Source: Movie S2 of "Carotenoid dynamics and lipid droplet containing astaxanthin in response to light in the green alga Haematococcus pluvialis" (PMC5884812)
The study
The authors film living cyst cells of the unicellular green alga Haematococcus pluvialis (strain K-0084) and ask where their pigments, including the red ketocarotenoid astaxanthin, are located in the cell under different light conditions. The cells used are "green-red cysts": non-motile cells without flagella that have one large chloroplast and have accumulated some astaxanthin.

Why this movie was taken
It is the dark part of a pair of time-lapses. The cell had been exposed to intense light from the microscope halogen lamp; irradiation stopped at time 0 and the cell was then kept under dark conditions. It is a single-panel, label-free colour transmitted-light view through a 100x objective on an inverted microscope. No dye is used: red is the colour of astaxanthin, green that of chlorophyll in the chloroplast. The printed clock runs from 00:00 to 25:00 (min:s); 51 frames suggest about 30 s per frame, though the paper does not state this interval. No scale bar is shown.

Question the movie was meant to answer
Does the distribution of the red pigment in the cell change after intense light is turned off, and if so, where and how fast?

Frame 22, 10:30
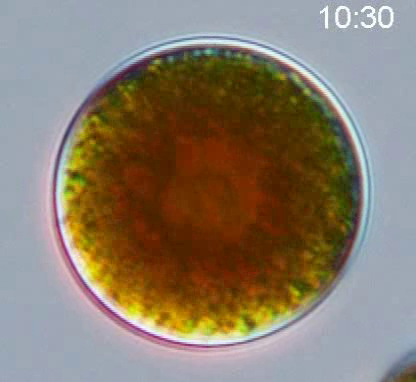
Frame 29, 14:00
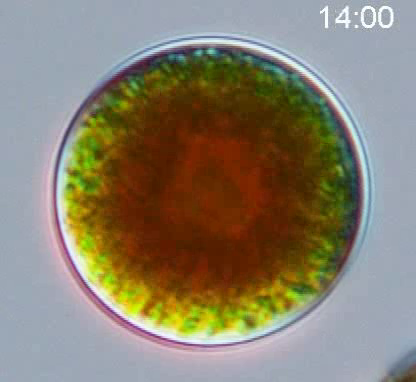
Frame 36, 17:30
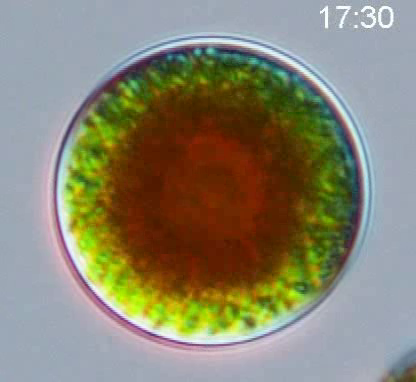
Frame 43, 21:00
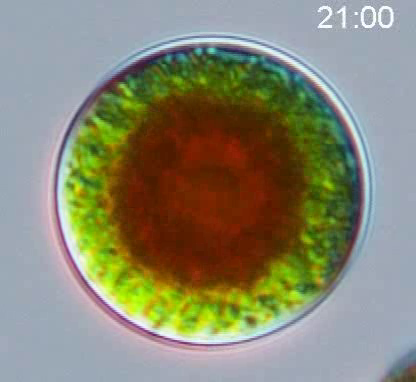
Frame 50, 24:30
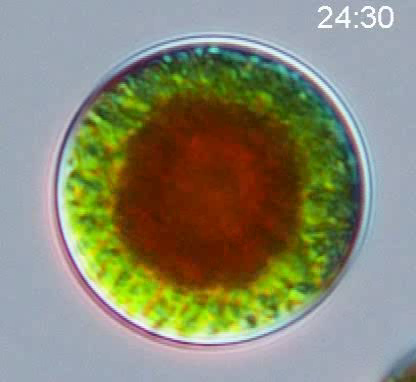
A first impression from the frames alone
The retreating pigment front sharpens instead of blurring. Seen: at about 09:00-12:30 astaxanthin grades broadly into the chlorophyll-rich rim. By 18:30-21:00 the same boundary is narrow and smooth, and it stays so while creeping inward. Established: droplets spreading by unbiased random motion would blur a boundary. Inference: droplets probably move with an inward bias and pile up against a limit, either a packed droplet mass or the inner face of the chloroplast. A sphere of about 60% of the cell radius holds about a fifth of the cell volume, so the final size could be set by droplet volume rather than by an incomplete response.

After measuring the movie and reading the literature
Red pigment edge sharpens as it retreats
In one algal cell filmed after bright light was switched off, the red pigment cleared from the outer rim first and ended as a central ball whose edge was about half as blurred as midway through the retreat; what moves the droplets, and what sets the edge, was not tested.

In a resting Haematococcus cyst, astaxanthin droplets lie around the nucleus inside a peripheral chloroplast. Bright light spreads them and darkness brings them back. The first reader saw the red margin sharpen during the return.

In the one cell filmed (1 of 1) that is real. Projected edge width stays at 32-34 px until about 12 min and falls to about 17.5 px by 24 min, in 12 of 12 sectors of the same cell. Wall sharpness, core texture and background stay steady. Part of the narrowing is cheap: a shrinking sharp shell narrows in projection, and so does a mixture of first and last states. After shell inversion the local width still falls from 22-29 to about 12 px, and the inversion recovers synthetic edges of these sizes, with early widths if anything understated. The margin is not broad from the outset: pigment first fills the cell almost to the wall, its edge broadens as the rim thins, and only then sharpens.

The rim clears from the wall inward, half-clearing at 9.7 min at 140 px and 19.9 min at 95 px, about 0.5 um/min, in 8 of 8 sectors. Diffusion into a fixed trap, accretion on a growing core and uniform release all give the reverse order. One unbiased model survives: droplets released from the wall inward, diffusing fast and captured centrally. The movie therefore shows net outside-in transfer, but not that individual droplets are driven inward. Neither cause nor motor was tested.

The 'limit' is also open. Core density is still rising and the front still creeping at 25 min, which speaks against a finished packed mass, while the loss of apparent absorbance to 0.69 prevents volume estimates. An anatomical border is at least as likely: the one resting cell in Movie S1 starts with an equally sharp edge that fades almost in place under light, a red-channel minimum forms just outside the front, and chlorophyll is lower centrally in Figs 2 and 5. Those figures show other cells in the light experiment.

The paper reports the return, its slowness and a residual wall ring and prints the stills; no opened figure or supplement measures the dark-phase front. Directed pigment aggregation is known in melanophores, and actin/ER-linked globule migration was proposed by Peled et al. (unread; summarised). What is left is a modest measurement from one cell. Confocal dark returns in many cells, with droplet tracking, chlorophyll imaging and actin inhibitors, would decide between biased motion and release, and between chloroplast border and packing.

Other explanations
1. Outside-in release plus unbiased diffusion and core capture: order and narrowing fit; not excluded, about 30%.
2. Diffusion into a fixed trap, a growing (accreting) core, or uniform release: all clear next to the core FIRST (t50 at r=95 -> 140: 1.5 -> 12.5, 15 -> 19, 7.5 -> 11.5 min), opposite to the data (earlier run). About 5%.
3. Droplet-packing limit as the final edge: later slowing near the core fits; inverted peak density still rising 0.88 -> 1.05 (f37-51) argues against a finished packed mass. Core size versus lipid content cannot be tested in 1 cell. About 20%.
4. Two-state exchange: narrows the edge too, but predicts x50 96.5 at f25 (measured 108.2) and one common t50 (measured 10 min spread). Rejected as the whole account.
5. Projection only: explains part; width still halves after a validated inversion. About 10% as the whole account.
6. Homologous contraction of a droplet network: predicts width falling with radius (about 0.8); inverted width falls to about 0.55. About 15% as contributor or cause of motion.
7. Chloroplast reorganisation: red absorbance rises at r=125-140 and falls near 105 px. The authors' chlorophyll stability (Fig 2) is for light-on only. Not excluded.
8. Refocus or exposure: under 5%.
Percentages for movement (1, 2, 6, biased motion) and for edge (3, chloroplast border) are separate questions.

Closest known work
- NEAREST OPENED: PMC5884812 (source). Same movie and process; return to centre, slower kinetics and stills already printed. Left as new: measured sharpening, broaden-then-sharpen course and outside-in order, in 1 cell.
- PMC6433852 (passages read): dynein-driven melanosome aggregation in zebrafish melanophores; directed centripetal aggregation of pigment organelles is known; cell, cue and motor differ.
- PMC3543331 (passages read): 3D EM of the same species; oil droplets round the nucleus, chloroplast at the periphery; no live movement.
- PMC4162621 (passages read): astaxanthin central in induced palmella cells; no light-dark kinetics.
- Peled et al., ref 33 of the source: NOT opened, not found by search; known only from the source's summary. It proposed actin/ER-linked globule migration and may describe the return, which would lower novelty.
- PMC10346980 (abstract opening only): actomyosin-dependent lipid droplet movement in pollen tubes.

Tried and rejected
- Linear-intensity edge fits failed; absorbance widths used.
- Inverted widths before about f19 are meaningless (density flat to the margin).
- Slope normalised to contrast gives no clean sharpening trend at first: 0.033 (f1), 0.024 (f25), 0.044 (f49). It dips and recovers, so against f1 the net gain is small; this agrees with broaden-then-sharpen.
- Packing fraction dropped: apparent mass not conserved.
- Drift simulations with a density cap were numerically rough; not used as support. My earlier claim that diffusion models give the wrong order was too wide: a release-wave diffusion model passes.
- In S1 width becomes undefined as contrast vanishes.

